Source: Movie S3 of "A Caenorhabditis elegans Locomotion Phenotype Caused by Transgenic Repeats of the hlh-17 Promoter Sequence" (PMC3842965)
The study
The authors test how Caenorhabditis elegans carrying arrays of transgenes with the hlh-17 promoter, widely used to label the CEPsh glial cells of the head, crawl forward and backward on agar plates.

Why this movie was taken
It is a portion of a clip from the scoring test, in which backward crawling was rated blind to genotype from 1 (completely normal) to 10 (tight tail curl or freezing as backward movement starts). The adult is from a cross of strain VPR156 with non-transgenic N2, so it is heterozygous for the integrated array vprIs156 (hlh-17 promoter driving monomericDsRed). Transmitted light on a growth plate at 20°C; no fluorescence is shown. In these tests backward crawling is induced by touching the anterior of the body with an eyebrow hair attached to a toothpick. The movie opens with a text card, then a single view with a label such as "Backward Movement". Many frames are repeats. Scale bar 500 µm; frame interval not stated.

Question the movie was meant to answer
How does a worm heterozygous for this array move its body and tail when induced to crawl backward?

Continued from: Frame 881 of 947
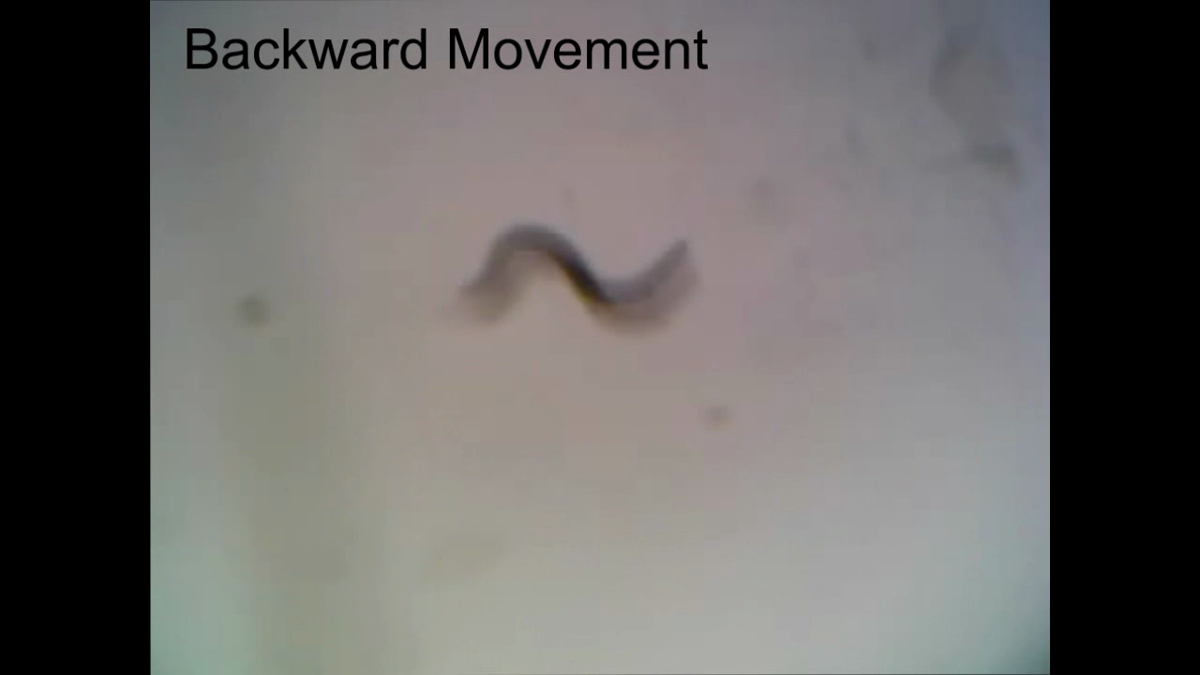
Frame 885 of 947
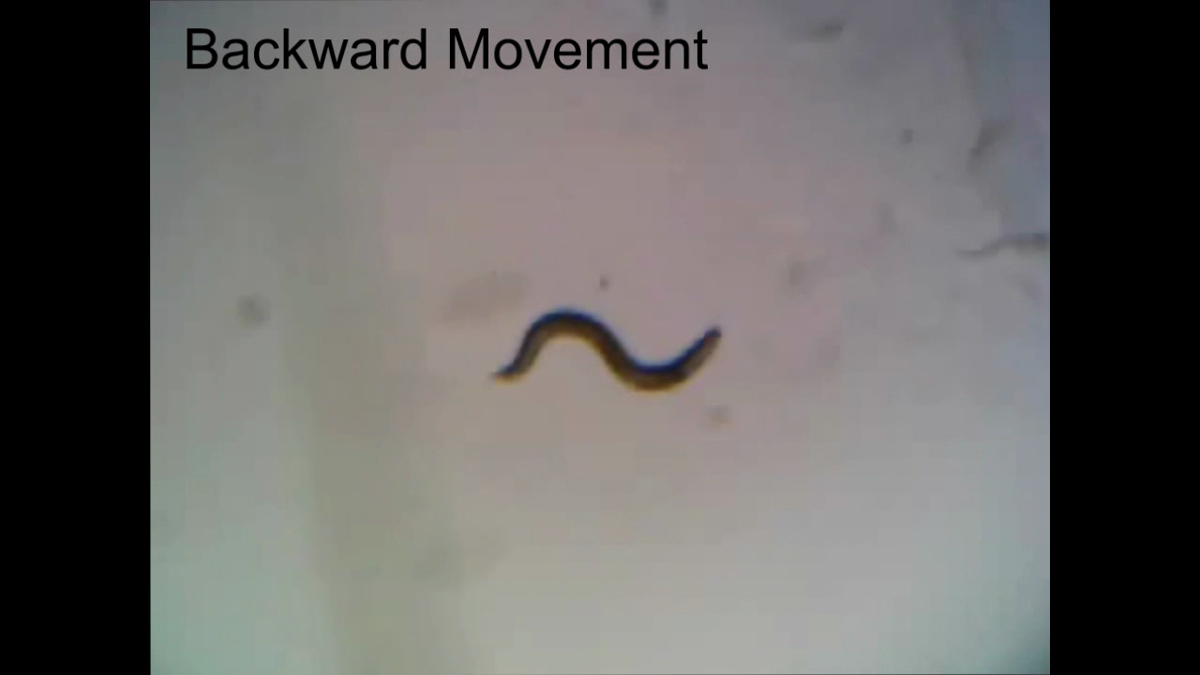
The worm's tail is partway through its side switch, and the tip is now sharp enough to judge. The thin tail tip turns outward, away from the curve of the posterior bend, as a shallow open flick well clear of the body. This supports the earlier reading that muscle on the new side is shortening, probably under A-type excitation while D neurons let the old side lengthen. The clean two-bend body posture also confirms that the preceding smear was plate motion and not a thrash.

The plate has moved again, carrying worm and agar marks by nearly the same amount. Any backward slide of the head relative to those marks is at most a few hundredths of a millimetre, too small to separate from the blur, so continued reversal is likely but not measured here.

No hair touches the body. The tail shows no tight curl, though the new bend's final depth remains open.

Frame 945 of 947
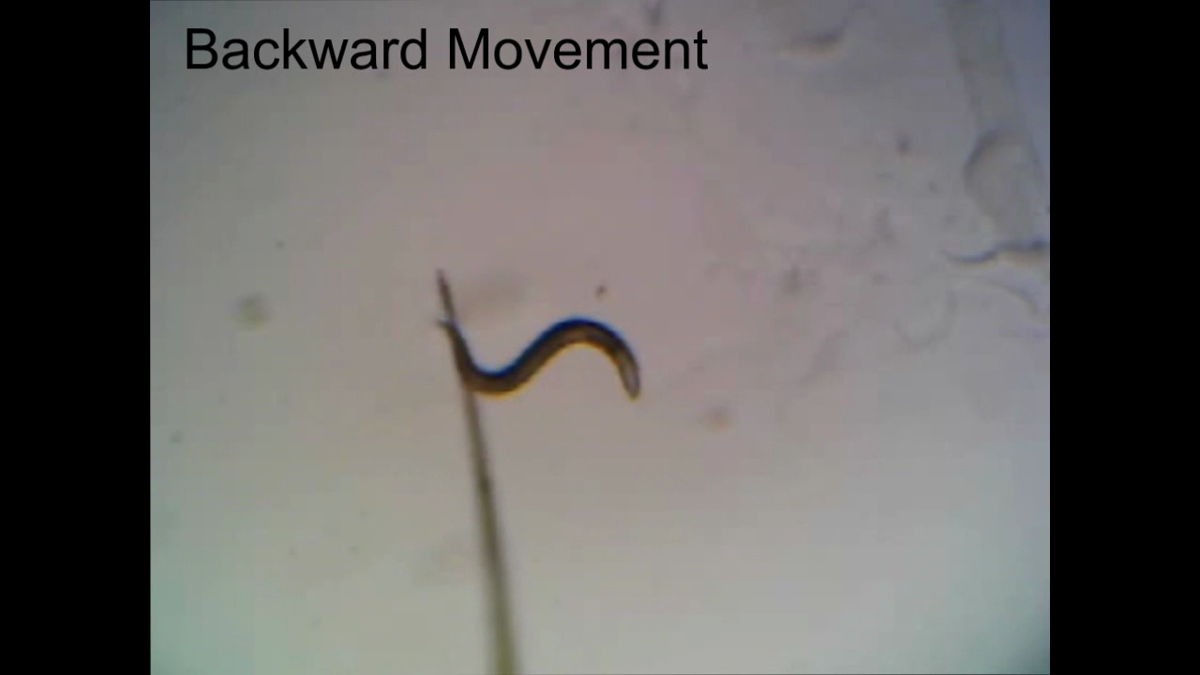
The worm completes one more tail side switch, so the flick left open last time was a normal backward bend. It deepens into a hook of about 100° with the tip clear of the body, stays strongly bent for longer than earlier hooks, then opens into the posterior bend as the tail backs out. At the end the extreme tip may flare the opposite way, though the hair now crosses it and could be deflecting it. A-type excitation and D-neuron release therefore probably still alternate at the tail.

The front bend runs out at the head, which straightens and then curves into the next bend. The head retreats over 0.25 mm while the mid-body bend drifts only about 0.05 mm headward over the agar, so little of the wave slips.

The hair reaches the tail only late, where PLM touch could favour forward drive, but no forward switch is seen by the end of this interval. Across both reversals shown, this heterozygote's tail hooks open without tight curls or freezing, consistent with the score of 2.

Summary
A crawling *C. elegans* passes alternating dorsoventral bends along its body. In wild type, AVB/B-type neurons drive head-to-tail waves and AVA/A-type neurons drive tail-to-head waves, while D neurons relax the muscle opposite each contraction. Times are frame numbers because the frame interval is unknown; by the scale bar this adult is about 0.8 mm long.

After anterior touch (271), this worm reversed, its tail leading with a hook that opened into a body bend (317). The tail then alternated sides (361–419), and backing continued after the hair lifted away. When the hair met its tail again, backing stalled, the head curled deeply, and the worm switched to forward crawling (465–507), with its head leading the wave (507–549).

After the hair crossed its head, it reversed again (from about 601) and kept backing to the end (945), with a long slow stretch around 653–689 and a shorter one around 771–793. Each earlier tail hook opened and moved headward as a body bend while the next formed on the other side; the last was still opening when the tail met the hair. The unchanged posture at 635 was probably a repeated frame. These movements are consistent with working A-type excitation and D-neuron release, though no neuron was imaged.

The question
The heterozygote backs up by rhythmic tail-to-head bending. Its tail forms hooks of roughly 75–110° that stay open, clear of the body, then unbend as the next bend starts on the opposite side. Neither reversal onset (271–317 and 601–633) shows a tight curl or freeze, and later cycles (633–945) show repeated release, agreeing with the score of 2.

The study's other clips give a scale. A non-transgenic N2 worm induced to back up makes tail bends of about 80–105°, so this worm's hooks largely overlap the normal range. A homozygote rated 8 hooks its tail to about 150–160° and then curls its posterior body, and a VPR156 worm winds into a closed ring. This heterozygote resembles N2, but these are single animals, and the movie cannot say which cells the array affects. The opening card also disclosed the score, so my reading was not blind.

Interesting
1. Backing continued without visible contact (405–419 and 875–885). AVA activity may outlast touch, as in wild type. I am confident of the behaviour, but not of its cause. Calcium imaging of AVA after one timed touch, in N2 and heterozygotes, would test it.

2. Tail hooks lasted longer as the test went on: bends above 50° held for about 12–30 frames in the first reversal and 28–42 in the last four cycles, while backing slowed from about 5 to 4 µm per frame. Repeated prodding could hold the worm back, drive could fade, or muscle release could be slightly late. I am fairly sure of the trend and unsure of its meaning. Curvature tracking after one touch per worm in N2, heterozygotes and homozygotes, with DA9 and DD6/VD13 imaging, could separate these.

3. Hooks toward one side were usually a little deeper (mostly 92–101°, against about 82° on the other), although the deepest single hook, about 110° near 857, was on the other side. The full phenotype is a ventral coil, so a weak ventral bias is possible, but ventral cannot be identified at this resolution. Confidence is low. Repeating the measurement with the vulva visible would test it.

4. Slip varied between cycles: bends moved only about 0.05 mm at 271–317 but drifted headward by roughly 0.1 mm in several later intervals. Surface grip, hair contact or wave coordination could contribute. Confidence is low to moderate because the plate moved. Tracking on uniform agar with a fixed stage, comparing hair-free and touched stretches, would test this.

